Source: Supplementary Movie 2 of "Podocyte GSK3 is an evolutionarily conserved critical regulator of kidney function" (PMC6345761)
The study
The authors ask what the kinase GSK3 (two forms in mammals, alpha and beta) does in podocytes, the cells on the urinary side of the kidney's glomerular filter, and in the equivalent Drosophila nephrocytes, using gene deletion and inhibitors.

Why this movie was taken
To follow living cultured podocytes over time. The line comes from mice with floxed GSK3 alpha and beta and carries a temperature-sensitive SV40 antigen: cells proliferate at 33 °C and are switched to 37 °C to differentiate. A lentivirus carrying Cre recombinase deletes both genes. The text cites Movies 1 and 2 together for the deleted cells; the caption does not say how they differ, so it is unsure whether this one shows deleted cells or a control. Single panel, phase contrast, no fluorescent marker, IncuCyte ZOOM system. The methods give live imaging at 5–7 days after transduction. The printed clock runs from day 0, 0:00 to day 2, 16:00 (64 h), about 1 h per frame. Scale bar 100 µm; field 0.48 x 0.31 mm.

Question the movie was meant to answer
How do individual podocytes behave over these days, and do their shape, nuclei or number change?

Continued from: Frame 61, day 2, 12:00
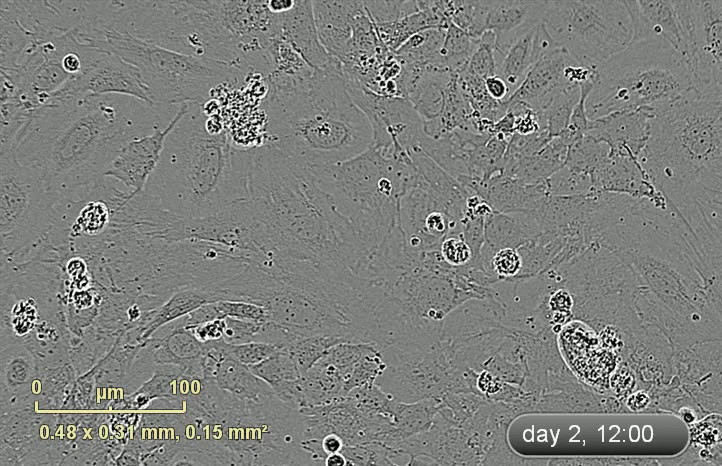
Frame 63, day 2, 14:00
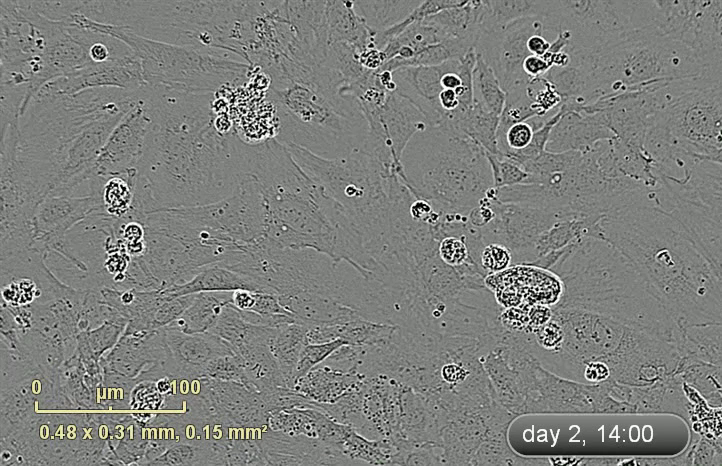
Podocytes in the upper-right group enter another burst of rounding while earlier round cells flatten. The one still rounded there at 12:00 is gone by 13:00, with ruffled, granular cells in its place, favouring a late-readhering daughter. By 14:00 two tight haloed pairs and one smooth sphere, about 17 µm wide, have appeared in this group, with no sphere visible an hour before. This fits rapid mitoses, but one pair lies where the ruffled cells had just spread. A second division so soon is unlikely, so recent daughters may have rounded again, and pairs alone could overcount divisions.

The bottom-edge pair separates by 13:00 into two irregular bodies, and by 14:00 only spread cells are visible nearby, again favouring readhesion.

The large lobed clump travels roughly 60 µm and uncovers a broad cell with one oval nucleus, supporting passive carriage of this old aggregate over living cells. The ballooned body at lower right becomes jagged, consistent with continuing degeneration.

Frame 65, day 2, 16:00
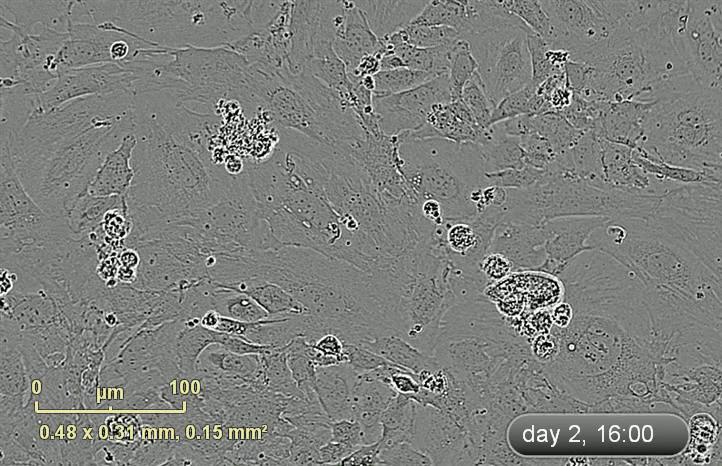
Most podocytes in the upper-right burst flatten again quickly, so their rounding was reversible rather than the start of detachment. By 15:00 the smooth sphere is gone, and a flat, ruffled, granular cell occupies its place. One tight pair merges into a single knobbly body, then spreads by 16:00 as a granular patch in which two daughters cannot be resolved. The other pair leaves debris among spread cells. Division remains likely, but these outcomes reinforce my caution about counting pairs.

A new pair low in the centre at 15:00 is gone by 16:00. Two contracted bodies with pointed processes lie nearby, either daughters readhering or fresh contractions.

The now compact, granular body at lower right still looks degenerate. The large lobed clump, present since the first hour, ends the movie still rounded up and ringed by smaller round bodies, as a lasting aggregate of dying or loosely attached cells. The broad cell it uncovered keeps one oval nucleus.

As the movie ends, the podocytes remain motile, with probable divisions and deaths side by side and no clear multinucleation. With the genotype of this culture unstated, neither can be attributed to GSK3 loss.

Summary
Podocytes wrap glomerular capillaries and are normally post-mitotic. This cultured line should leave the cycle when SV40 antigen is lost at 37 °C, yet its cells kept crawling, contracting and respreading for 64 h. At day 0, 0:00, broad and small stellate cells were separated by gaps; by day 1, 7:00, thin lamellae covered most of the surface. Spheres repeatedly gave way within one to three hours to small paired cells, as in mitosis, most clearly at day 1, 3:00–4:00, 5:00–7:00 and 15:00–17:00, when a spread cell with one oval nucleus became an equal pair and then small ruffled cells, and again at day 2, 7:00–10:00. Other contracted cells flattened again without a traceable division.

Some cells fragmented or stayed round for hours, probably dying, as did the pair that followed a sphere at day 0, 22:00. The large lobed clump is one aggregate, present from the first frame at upper right and carried over living cells to the lower right by day 2. A second clump, at upper left, lasts from day 1, 2:00 to the end.

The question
The movie answers this partly. Shape changes are clear: individual cells alternate between spread, spindly and rounded forms within hours. Probable divisions add cells, while probable deaths remove them, and migration across the field prevents a reliable net count. The culture does not thin out: the area with visible cell texture rose from about three quarters to nearly nine tenths in the first 16 h and mostly stayed between 80 and 90% afterwards. Nuclei are only partly readable: broad cells with one large oval nucleus appear from start to end, with no clear multinucleation, although granular cells often hide theirs. DNA content and chromosome segregation cannot be judged.

Movie 1, from the same study and time window, looks very different. Its cells are few and some are giant, with broad central regions holding many rounded profiles that could be several nuclei, one lobed nucleus or vacuoles. Its textured area falls from about half to a quarter, and I saw no clear division in the frames I compared. Other podocyte studies link cell-cycle re-entry to failed division, multinucleation and loss (PMC12006314). Movie 1 therefore looks more like a culture with failing division, and this movie more like a control or a weakly affected one, but that is a guess: the captions name neither genotype, starting density differs, and there is one field of each.

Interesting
Broad cells contracted onto radial retraction fibres at day 0, 13:00 (a sphere about 25 µm wide) and day 1, 22:00, and both bodies were gone within an hour. The broad one-nucleus cell seen at day 2, 2:00 was probably a neighbour, so the outcome is open: division, aborted mitosis, which would raise ploidy, or contraction outside mitosis. Contraction is fairly certain, its cause is not. Chromosome and cell-cycle reporters, filmed every few minutes, would separate these.

Large-nucleus cells coexist with small, apparently dividing cells. Uneven Cre deletion, uneven SV40 loss or polyploidy could explain this. The size mixture is clear, the explanation a guess. Single-cell staining for GSK3, SV40 antigen and DNA content after filming would test it.

Vacuoles filled a cell at day 1, 22:00 and had largely dispersed by day 2, 2:00; another cell lost most of its vesicles at day 2, 6:00–7:00. They may be reversible stress vacuoles or macropinosomes, which GSK3 inhibitors increase in other cells (PMC11139033). Confidence is low, because overlying debris could mimic them. Fluorescent dextran uptake and lysosome dyes, in deleted and control cells, would tell.

